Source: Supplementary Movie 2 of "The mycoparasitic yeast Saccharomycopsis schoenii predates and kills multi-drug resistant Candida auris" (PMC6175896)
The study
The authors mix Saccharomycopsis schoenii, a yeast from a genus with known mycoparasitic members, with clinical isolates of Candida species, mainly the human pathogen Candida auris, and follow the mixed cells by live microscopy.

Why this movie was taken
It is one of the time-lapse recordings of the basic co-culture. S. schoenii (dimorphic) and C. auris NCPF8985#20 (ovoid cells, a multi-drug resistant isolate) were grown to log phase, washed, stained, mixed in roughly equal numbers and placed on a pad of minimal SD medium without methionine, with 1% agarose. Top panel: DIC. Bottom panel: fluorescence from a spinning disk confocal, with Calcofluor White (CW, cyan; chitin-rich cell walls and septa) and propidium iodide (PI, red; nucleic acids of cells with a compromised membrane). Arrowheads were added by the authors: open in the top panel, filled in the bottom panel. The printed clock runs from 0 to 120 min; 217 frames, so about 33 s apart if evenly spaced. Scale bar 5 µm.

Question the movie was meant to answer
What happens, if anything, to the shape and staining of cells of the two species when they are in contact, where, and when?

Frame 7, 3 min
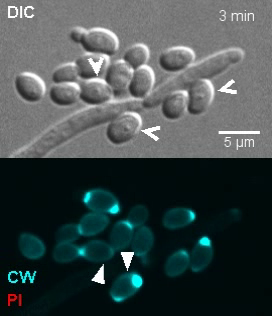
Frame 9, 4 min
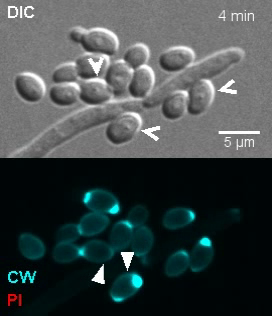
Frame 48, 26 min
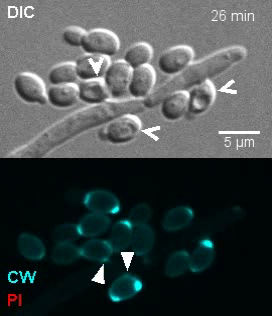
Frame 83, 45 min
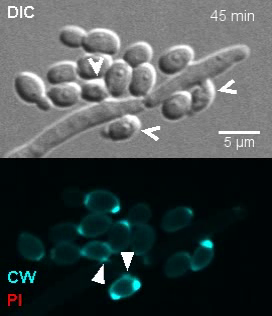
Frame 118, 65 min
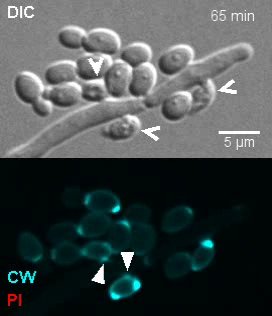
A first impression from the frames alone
The tip stays stalled after the apical cell's own visible victim collapses, and resumes only after the victims of the cell behind collapse. Seen: the victim near the tip lies against the apical cell and collapses at 27-28 min, whereas the other two lie against the cell behind the constriction and collapse at 34-35 min. The tip is nearly still from about 20 min and resumes at about 37 min. Known: S. schoenii pauses daughter-cell growth while attacking S. cerevisiae (PMC11392346). Inference: if the pause belonged only to the attacking cell and ended at collapse, the tip should have resumed nearly 10 min earlier. The two predator cells may be coupled through the junction, or the apical cell may keep its growth machinery at the peg after prey collapse. A chance pause cannot be excluded.

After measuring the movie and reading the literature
Predator yeast tip waits after prey collapses
In this one filament of a predatory yeast, the growing tip almost stops during an attack and restarts about nine minutes after the prey beside it caves in; one tip in another recording waits about as long with only one attacked mother-bud pair in view, so the wait by itself is no evidence that neighbouring predator cells hold each other back.

Saccharomycopsis schoenii kills other yeasts by pushing a peg into them. The first reader saw the tip stay still after its own victim collapsed, resuming only after two victims of the cell behind collapsed, and suggested that the predator cells may be coupled.

The tests that would settle coupling could not be run: no filament here offers a clean rear-only attack, and nothing shows whether the junction is open. What follows is timing.

In the single main-movie tip the timing holds. It grows slowly until frame 38 (20.5 min), nearly stops, and restarts at frame 68 (about 37 min; range 63-71). The constriction is still and neighbours show no focus jump. The tip's victim collapses at frames 51-52, the other two at 63-64. 'Only after' is less firm: the range reaches those collapses, and the upper victim changes again at frame 75.

The inference assumes that a pause confined to one cell ends when its prey collapses. Movie 1 contradicts that in one tip with one attacked mother-bud pair in view. The mother collapses at about frame 38 and the tip restarts at 56-59, some ten minutes later, against nine in the main movie. Other victims could lie outside the frame.

Movie 3 speaks against a fixed delay. Tip T1 restarts one to eight minutes after its prey collapses; T4 restarts 3.4 minutes after a victim at its junction, attacker unassigned. So 3 of 3 tips with an assigned victim restart after its collapse, but only 2 of 3 after nine to ten minutes. Also in Movie 3, a prey-free pole on T1's filament (T2) did not restart with that collapse; it stayed still until frame 141 and may have been resting. Prey-free T5 paused 7.6 minutes as a septum appeared, so pauses also occur without attack.

The junction's Calcofluor ridge fits a septum or a bud-neck ring. If the compartments are one undivided unit, a shared pause would be ordinary: PMC11392346, the nearest paper opened, describes daughter growth halting in such a unit.

The source paper already states the pause and resumption. Its text, Fig. 1 and supplement text give no delay after collapse. What is left is small: in two of three tips timed, the growth pause outlasted visible collapse of the tip's own prey by nine to ten minutes. Why is untested. Coupling across a septum is not excluded; I give it about 8%.

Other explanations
1. Coupling of two predator cells through the junction (about 0.1). For: the restart (63-71) coincides with the rear collapses (63-64), and shorter delays exist in Movie 3. Against: one event; the same delay in Movie 1 without a visible rear victim. T2, a prey-free pole on the same Movie 3 filament as T1, stayed still until frame 141, far past T1's victim's collapse at 64, so it did not restart with it; it may have been a resting pole. 2. An undivided mother-daughter unit attacking three prey, pause ending with the last (about 0.1). For: PMC11392346 shows such a unit pausing, and one predator making several pegs. Against: a Calcofluor ridge at the junction (about 34 versus 12 just outside) fits a septum, though also a bud-neck ring. 3. An ordinary pause unrelated to attack (about 0.08). For: in Movie 3 prey-free T5 slowed 7.6 min (frames 141-160) as a septum became visible, and T3 slowed 18.9 min (266-315), though the other end of that cell touched prey. Against: the stall follows attack in Movies 1 and 2. 4. Drift or focus (about 0.02): constriction still, no focus jump in neighbours at frame 68.

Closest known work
Nearest: PMC11392346 (opened by keyword passages): S. schoenii daughter growth halts during predation of S. cerevisiae and resumes at its previous position (n=21), with mitosis blocked (n=9). Same pause; differs in prey and in timing by nuclear GFP; the passages read test no coupling across a septum. PMC6175896 (source, read): same pause, qualitative. Left as new: only that the pause outlasted visible collapse of the tip's own prey by 9-10 min in 2 of 3 tips timed. Others: PMC13608737 (passages), PMC6508603 (passages) and PMC12857228 (no keyword match) returned nothing on tip pause; PMC8148604 (Trichoderma polarity stress near prey) was seen only as an abstract.

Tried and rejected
Drift and focus measured and rejected as causes. Apical-cell width was viewed as cross-section kymographs, not measured; edges drift slowly with no visible step at frame 68. The first Movie 1 track failed at two of three offsets and was replaced by a half-maximum edge. Movie 3 pause detection failed in a check (scale bar not found) and was redone; T3 before frame 68 and plateaus after about frame 389 are tracker or path-end effects and unused. T6 (pauses of 24.2 and 8.3 min) and T4's earlier pause (6.4 min) were not matched to victims, so count neither way. Remote-tip pauses were rejected as a coupling test because the T5 pause coincides with a septum appearing.

